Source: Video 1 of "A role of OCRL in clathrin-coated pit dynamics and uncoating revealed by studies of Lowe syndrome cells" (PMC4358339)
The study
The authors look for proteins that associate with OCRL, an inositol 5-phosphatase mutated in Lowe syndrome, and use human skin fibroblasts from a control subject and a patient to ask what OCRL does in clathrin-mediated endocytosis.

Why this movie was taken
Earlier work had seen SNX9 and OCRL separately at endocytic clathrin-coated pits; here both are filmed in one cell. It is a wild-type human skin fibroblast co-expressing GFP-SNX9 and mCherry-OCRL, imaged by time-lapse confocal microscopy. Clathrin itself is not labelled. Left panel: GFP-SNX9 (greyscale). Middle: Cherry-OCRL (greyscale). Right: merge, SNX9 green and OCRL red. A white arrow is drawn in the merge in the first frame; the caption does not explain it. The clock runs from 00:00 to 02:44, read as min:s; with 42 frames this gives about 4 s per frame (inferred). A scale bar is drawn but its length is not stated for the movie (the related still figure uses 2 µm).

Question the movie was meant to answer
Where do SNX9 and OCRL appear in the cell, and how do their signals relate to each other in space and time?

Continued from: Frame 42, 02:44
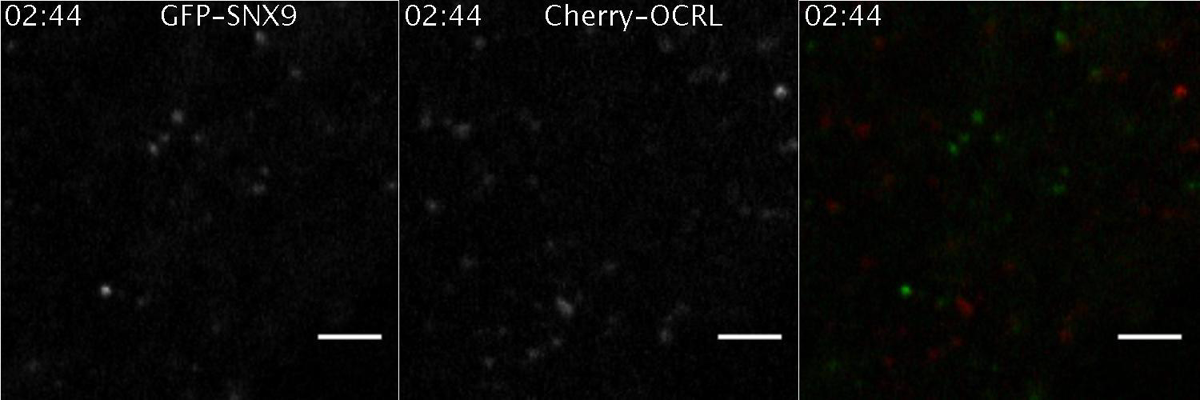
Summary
SNX9 and OCRL appear to act in sequence at small membrane sites, each running its own cycle. From other work, SNX9 gathers on late clathrin-coated pits and links curved, phosphoinositide-rich membrane to dynamin and actin; OCRL converts PI(4,5)P2 to PI4P, which should favour uncoating.

At 00:00 the proteins mostly occupied separate puncta. At the first arrowed site, SNX9 strengthened and stayed until 00:24, then fell as OCRL arrived at 00:28; OCRL dominated by 00:40 and was gone by 01:00. The left arrowed site began its handover around 00:48, OCRL built to 01:12 after SNX9 had left, and faded by 01:24. The right site gained SNX9 at 00:52, became OCRL-dominated by 01:16, moved off by about a punctum width, gained more OCRL to 01:36 and lost it around 02:00. Other sites repeated this order, including one around 01:16–01:20, two around 01:52–02:00 and one with a delay at 02:08–02:28. New SNX9 sites kept appearing to 02:44. SNX9 probably helps shape pits before OCRL lowers PI(4,5)P2, but neither scission nor lipid turnover is visible. In mouse fibroblasts OCRL comes only after scission and SNX9 peaks about 12 s after it (PMC3062526), while in another cell line SNX9 precedes dynamin (PMC5481832), so this handover could span scission or follow it.

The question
SNX9 and OCRL both appear as scattered puncta over a dim background. Many puncta carry only one protein at any instant, but at the clearest sites SNX9 comes first, the two overlap for roughly 4–12 s, and OCRL persists after SNX9 leaves. The order holds beyond the arrowed sites: across the field, OCRL follows SNX9 by about 12–16 s, and roughly three quarters of 18 bright, persistent SNX9 sites showed clear OCRL within 24 s of losing SNX9. The best examples are the arrowed sites (00:20–00:40, 00:44–01:08 and 00:52–01:16) and the site below the right arrow (01:08–01:20), where faint OCRL lay under SNX9 before the surge. The order is not universal, since some SNX9 sites end without visible OCRL and some OCRL puncta never show SNX9. Without labelled clathrin, pits cannot be separated from endosomes, and shared position does not show binding. A companion movie from the same study, with clathrin labelled, shows OCRL overlapping clathrin and tending to lag it, which supports a late-pit reading.

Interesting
1. OCRL stays for variable times, from roughly 25–30 s to nearly a minute at the right arrowed site, where it also grew brighter while moving away from the old SNX9 spot. Vesicles may differ in how fast they lose PI(4,5)P2 or pass to Rab5-positive endosomes. I am moderately sure of the variation, less of the cause, because a second carrier could arrive. Test by faster TIRF imaging with clathrin, a PI(4,5)P2 probe and Rab5.

2. OCRL does not scale with SNX9, and its timing can slip. The brightest SNX9 site, lost at 01:40–01:44, gained almost no OCRL; a weaker left-central site lost SNX9 over 01:44–01:52 without clear OCRL; and a bright left-central site lost at 02:04–02:08 gained OCRL only from 02:16. SNX9 alone may not set OCRL recruitment, or some pits abort. Confidence is moderate for the lack of scaling and low for the cause; detection limits, and the gradual dimming of both channels, could hide weak OCRL. Test with endogenously tagged proteins, SNX9 depletion and a scission assay.

3. SNX9 lifetimes differ, and SNX9 flickered weakly at the right arrowed site from 00:00 to about 00:36 before its sustained rise. This could reflect stalled pits, aborted recruitment or repeated budding at one spot. Confidence is low, given possible focus changes. Test by following SNX9, clathrin and dynamin together.

